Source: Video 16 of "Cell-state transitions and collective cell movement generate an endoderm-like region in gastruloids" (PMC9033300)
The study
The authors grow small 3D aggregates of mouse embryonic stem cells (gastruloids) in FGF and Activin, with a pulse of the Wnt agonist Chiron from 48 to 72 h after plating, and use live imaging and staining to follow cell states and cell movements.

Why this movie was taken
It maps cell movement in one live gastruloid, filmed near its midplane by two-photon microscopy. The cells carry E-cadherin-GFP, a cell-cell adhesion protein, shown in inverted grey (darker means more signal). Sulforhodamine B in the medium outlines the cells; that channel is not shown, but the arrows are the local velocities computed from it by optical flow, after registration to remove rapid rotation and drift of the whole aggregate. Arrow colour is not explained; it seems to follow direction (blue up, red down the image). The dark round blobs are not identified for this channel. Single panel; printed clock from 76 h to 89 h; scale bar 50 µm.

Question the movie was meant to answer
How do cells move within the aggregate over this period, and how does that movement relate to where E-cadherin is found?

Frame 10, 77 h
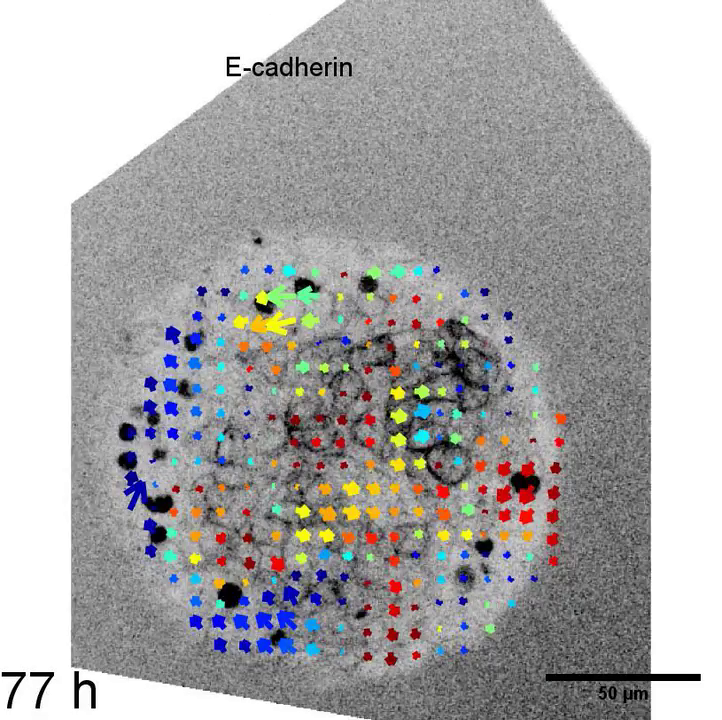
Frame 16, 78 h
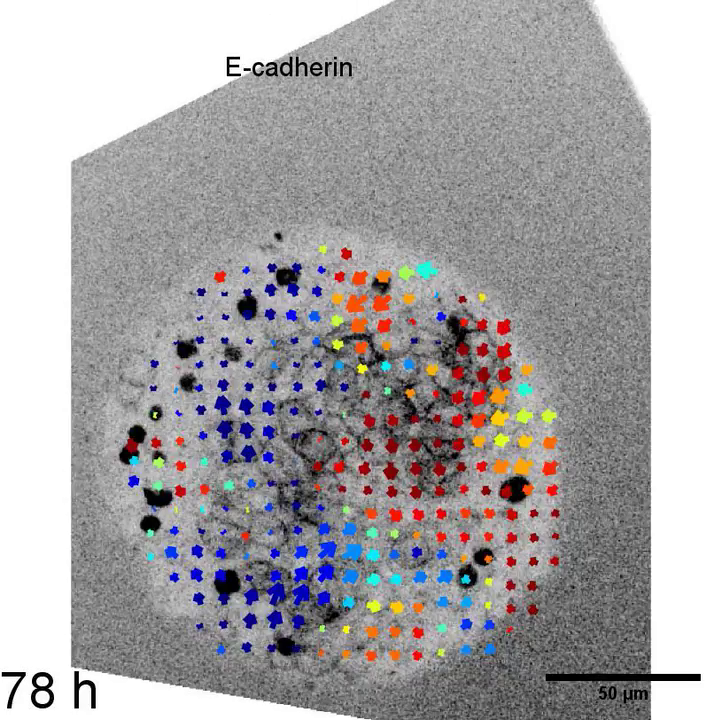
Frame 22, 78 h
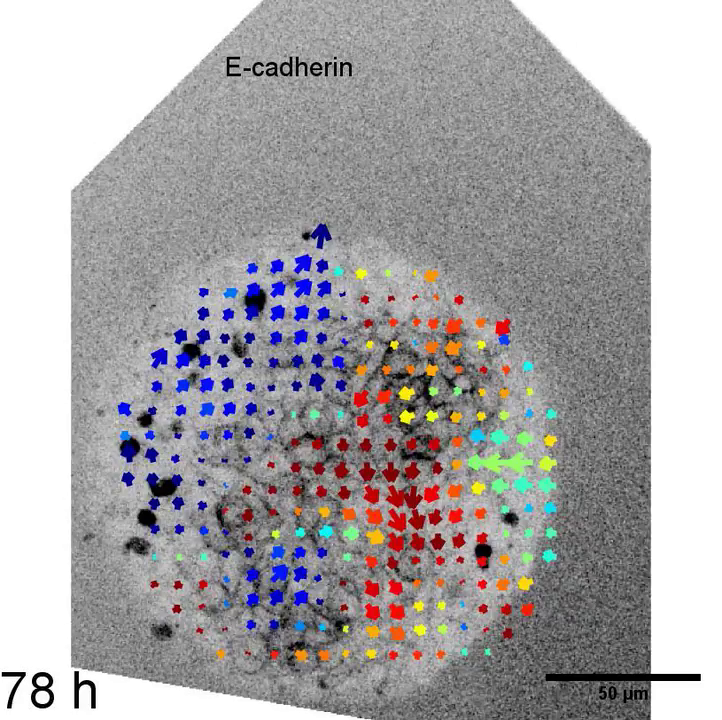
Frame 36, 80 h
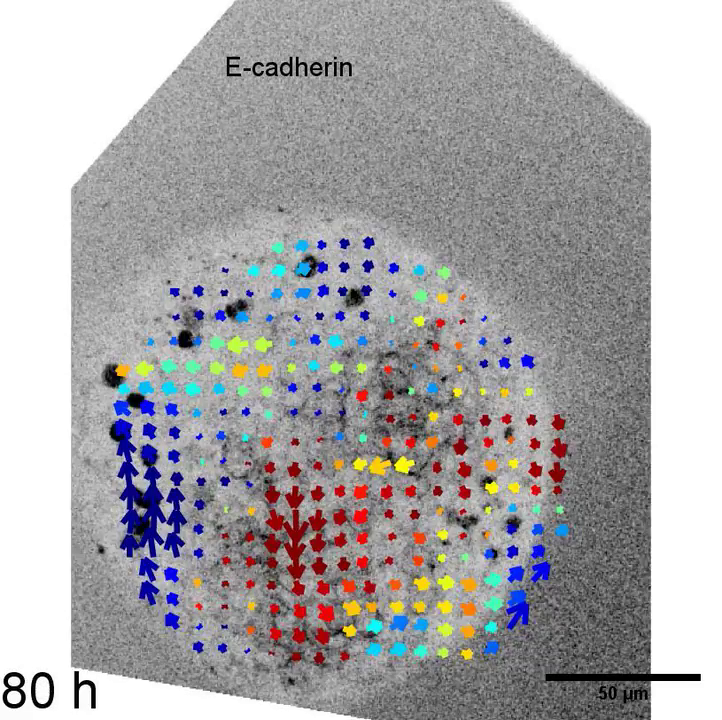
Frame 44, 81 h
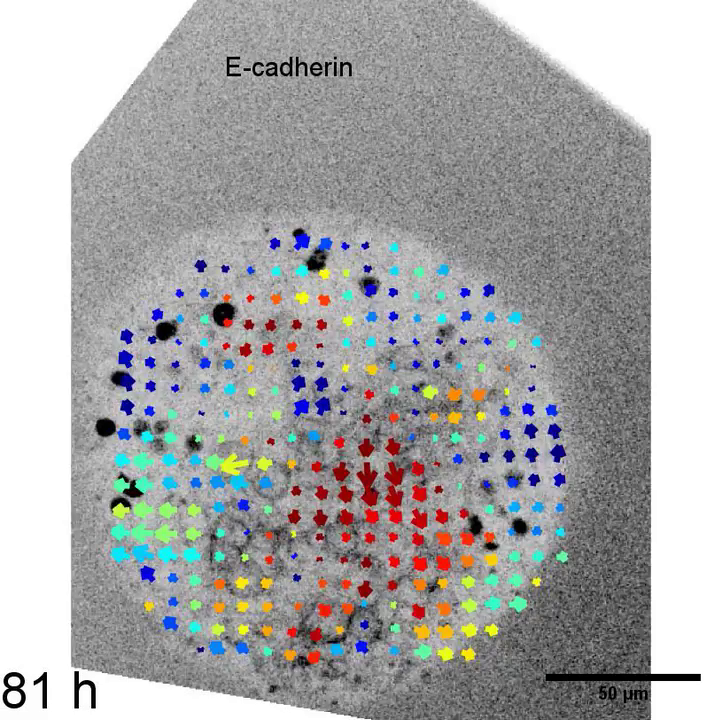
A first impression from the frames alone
Interior flow toward the future E-cadherin pole begins before E-cadherin polarises. Seen: from about 78 h an interior group already moves toward the lower pole, while the upper-right E-cadherin cluster is still prominent. This downward direction recurs through 79-81 h, as the cluster fades, and again from 83 h. The side of the upward return flow changes: mainly the left flank at 80 h, the right at 84 h. So the swirl that dominates changes sense while the central direction is largely kept. Inference: the axis may be set before E-cadherin becomes polar, by another asymmetry such as tension or T-Bra state. The summary stresses E-cadherin loss before steady flow; weaker, intermittent flow along the later axis precedes much of that loss. The upward stream above the centre at about 82-83 h is an exception.

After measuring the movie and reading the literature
Weak early flow; lead over E-cadherin polarity unproven
In one mouse stem-cell aggregate, weak flow toward the future tip appears within about an hour or so of E-cadherin becoming one-sided, well before steady flow at about 84 h, but one optical plane cannot say which comes first.

The decisive test, which of flow and E-cadherin polarity leads across many aggregates in 3D, could not be run. One aggregate (1 of 1) gives E-cadherin timing, in one plane, and its evidence points both ways.

The reader proposed that interior cells move toward the future E-cadherin pole from about 78 h, before E-cadherin is polar. I parsed the arrows of Video 16 and measured flow afresh in Video 8, the same aggregate with the cell-outline channel visible.

At 78-78.5 h arrows point up on the left of the core and down on the right. This looks like leftover rotation, although the raw rotation I measured was clear only at 78.0 h. From 78.5 to 79.75 h the arrows do favour down in the core, even after that gradient is removed. My measured speeds do not confirm a steady movement then: a small value at 79.0 h, zero at 79.5 h. The bold arrows give direction, not speed.

At 80-81 h there is a weak recirculation along the later axis, about half the strength seen at 87-88 h, weaker again with other flow settings. It fades until about 84 h, when sustained flow begins. The change of return side is only partly confirmed: arrows are longer on the left at 80 h, but both flanks point up, and the right clearly dominates only from 84 h.

E-cadherin contrast toward the final pole is near zero to 79.5 h, 0.10 at 80 h, 0.25 at 81 h and about 0.4 at 82-83 h. Thus most polarity precedes steady flow. It comes largely from fading of the upper-right cluster, and early core travel is at most about one cell (inferred), so transport is unlikely to explain it. Against this, the direction of best E-cadherin contrast is still 50-70 degrees off the final axis at 80-81 h, when the flow is already aligned. That favours the reader. Focus loss also remains possible.

Video 12, a T-Bra aggregate, also has early flow, at 81-83 h, so the early episode is seen in 2 of 2 aggregates. There it precedes T-Bra contrast along the final axis, but the flow axis first turned by some 70 degrees, so it was not fixed. Its later weakening is incomplete.

The paper already states that directed flow toward the future tip precedes the tip and plots it at 78 h, and its ensemble plot has E-cadherin polarising from 72 h. What remains new is a possible pulse and weakening in two aggregates. Cause is untested. I cannot tell whether flow or E-cadherin polarity comes first.

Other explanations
1. Flow axis leads E-cadherin polarity (first reader), about 30%. FOR: the three points listed against the best explanation; Video 12 flow 0.094 at 81 h when T-Bra down-contrast was 0.02. AGAINST: SRB speeds before 80 h are not distinguishable from zero; Video 12's flow axis turned from 86 deg (79 h) to 12 deg (82 h), so it was not fixed, and a weak T-Bra bias (0.12 at 60 deg) pointed the same oblique way, though illumination may cause it.
2. E-cadherin change is loss of focus or out-of-plane motion, about 20%; timing would then be unresolved. AGAINST: contrast persists and grows to 90 h; wide-field ensemble data polarise too.
3. The 80-81 h pulse is noise or z drift: about 25% for Video 8 taken alone, overlapping with the others. FOR: one hour long, weaker with lag 2. AGAINST: an early episode in 2 of 2 aggregates and visible in the authors' own arrows.
4. The 78-78.5 h arrows are residual rotation: likely, inferred from their left-up/right-down pattern; raw SRB rotation supports it at 78.0 h but not at 78.5 h.

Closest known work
PMC9033300 (source; main text and figures opened): nearest. Same early flow to the future tip with peripheral return, and E-cad polarising from 72 h. Left as new: only per-aggregate timing, with a possible pulse and lull. PMC12621816 (opened at keyword passages): agent model of gastruloid symmetry breaking; the flow keywords found no flow measurement. PMC11607688 and PMC5702072 (search openings only): axis patterning and T-Bra polarity, no flow in what I saw. A later study of Marangoni-like flows in gastruloids is recalled from memory; searched for, not found here, so novelty of the timing cannot be asserted.

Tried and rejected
First flow fit failed on outlier vectors; replaced by robust rigid-motion removal. First E-cadherin dipole had misaligned panels and gave about 0.1 downward already at 76 h; the next mask removed the E-cadherin clusters themselves. Both discarded for a check. First lag/radius test gave no output; rerun smaller. Arrow colour gives direction only and was not used as speed. Needed but not done: 3D imaging, many aggregates, an E-cadherin plus T-Bra double reporter, a no-Chiron control, single-cell tracks and a formal lead-lag test.

